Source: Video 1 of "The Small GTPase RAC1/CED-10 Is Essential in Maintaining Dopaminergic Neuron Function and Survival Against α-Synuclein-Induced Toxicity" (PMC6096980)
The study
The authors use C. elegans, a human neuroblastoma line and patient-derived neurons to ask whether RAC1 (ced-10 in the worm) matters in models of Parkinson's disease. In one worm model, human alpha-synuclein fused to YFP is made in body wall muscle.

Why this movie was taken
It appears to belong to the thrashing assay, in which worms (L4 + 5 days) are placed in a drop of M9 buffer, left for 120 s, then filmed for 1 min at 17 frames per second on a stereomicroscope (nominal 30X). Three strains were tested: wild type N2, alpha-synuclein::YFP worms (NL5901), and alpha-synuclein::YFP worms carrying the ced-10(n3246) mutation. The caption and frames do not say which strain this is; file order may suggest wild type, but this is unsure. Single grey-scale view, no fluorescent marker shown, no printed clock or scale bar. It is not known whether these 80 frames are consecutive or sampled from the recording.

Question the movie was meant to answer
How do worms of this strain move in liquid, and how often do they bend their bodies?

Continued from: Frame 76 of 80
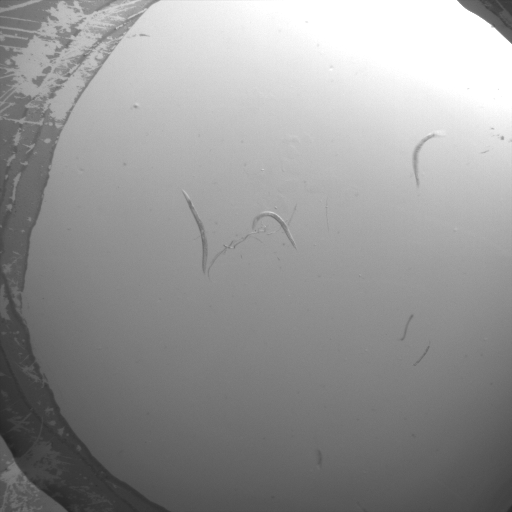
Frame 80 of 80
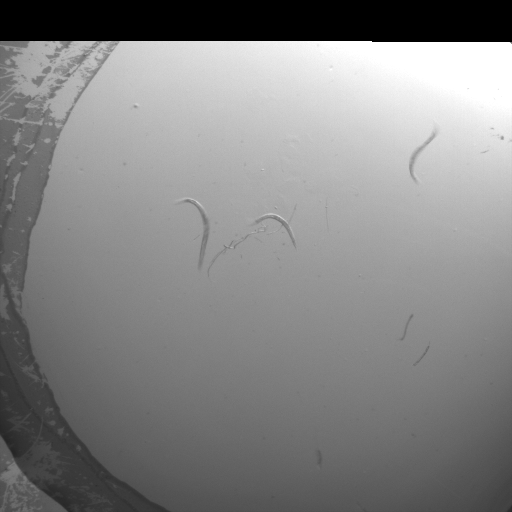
All three adults are still passing bends backward from the presumed head as the clip ends. The far worm's arch peaks near frame 78, then its head end sweeps outward by frame 80, leaving an S. Peaks near 43, 55, 66-67 and 78 keep it at about 1.4 cycles per second if frames are consecutive.

The third worm turns its faint curve into a real stroke as its head hooks over at frame 78 and contraction deepens into the front half, on the same side as that faint curve. It last hooked to this side near frames 47-48, about 31 frames ago, and to the other side near frame 62, so it runs at about 0.55 cycle per second. Its tail swings away from the strand, which stays put, so nothing holds it there.

The middle worm holds its hook through frame 77, then opens it from the head, about 20 frames after its last opening, near 0.85 per second. Its cycles of roughly 17, 19 and now 20 frames suggest mild slowing, but three are too few to call a trend.

Each adult sustains a rhythm without visible stalling, but at a different tempo. Strain, age or individual variation could set those rates; this clip cannot separate them.

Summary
Swimming worms alternate contraction between dorsal and ventral body wall muscle. In *C. elegans* generally, cholinergic motor neurons drive this alternation, GABAergic ones inhibit the opposing side, and stretch-sensing B-type motor neurons help pass each bend tailward (PMC8560089). The 80 frames span about 4.7 s if consecutive at 17 per second. Throughout, three adults start bends at the same end, probably the head, and pass them rearward. All three also drift slightly toward that end, the far worm by about a quarter of a body length, which fits forward swimming, although moving fluid could add to it.

The far worm keeps a cycle of about 12 frames, with same-side arches near frames 7, 19, 31, 43, 55, 66-67 and 78. The middle worm's cycle is about 18 frames, lengthening from roughly 17 to 20 over the clip. The third worm is slowest. It curls into deep Cs that open toward the middle worm near frames 8, 37 and 68 and away from it near 22 and 53, so a full cycle takes about 30 frames. Its tail pushes a strand aside near frames 65-69, and the strand settles back when the tail leaves. The small bodies, possibly larvae, never move.

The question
The movie answers it partly. These worms swim with alternating, propagated C-shaped bends, shown by the passage through an S in the far worm (frames 24, 80) and the opposite Cs of the third (frames 22, 37, 53, 68). If frames are consecutive, full cycles run at about 1.45 per second in the far worm, 0.94 in the middle one and 0.57 in the third, or roughly 87, 57 and 34 per minute. Counting each side's bend separately doubles these. Three worms over a few seconds cannot give a reliable strain average. Lower thrashing has been reported for NL5901 than for N2 (PMC8243224), but with the strain, frame sampling and comparison groups missing, nothing here tests alpha-synuclein or ced-10.

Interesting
1. Adults sharing one drop differ about 2.5-fold in tempo. This could reflect health, ageing, size or swimming state; the slowest worm also looks about a quarter longer than the others. I am fairly sure of the difference, given consistent sampling, but not its cause. Wild-type worms raised alike also swim very differently, and one worm's rate can drop for a few seconds (PMC4102393). Tracking individuals over minutes and days would separate stable from momentary differences.

2. The slowest worm makes by far the deepest bends, and makes them on both sides, which fits each stroke needing longer to build. A model in which muscle sides switch at a stretch-feedback threshold explains slow bending followed by rapid reversal (PMC8560089), and a higher threshold would give deeper, slower strokes. Depth is not the whole story, since the middle worm bends no more deeply at its peak than the far worm yet beats more slowly. With three worms this is only suggestive. Curvature tracking in many animals, different fluid viscosities and proprioception mutants could test it.

3. Two worms stroke unevenly. The middle worm's head is bent to one side for about 70% of the time, and roughly twice as deeply as to the other. The far worm's arches (near frames 43, 55, 67, 78) are nearly twice as deep as its opposite Cs (near 37, 49, 61, 72). This could mean uneven dorsal and ventral drive or a turning bias; tilt could mimic it. In wild type, swimming asymmetry increases with age (PMC4102393). My confidence is moderate. Identifying the vulva side and imaging muscle calcium would test it.

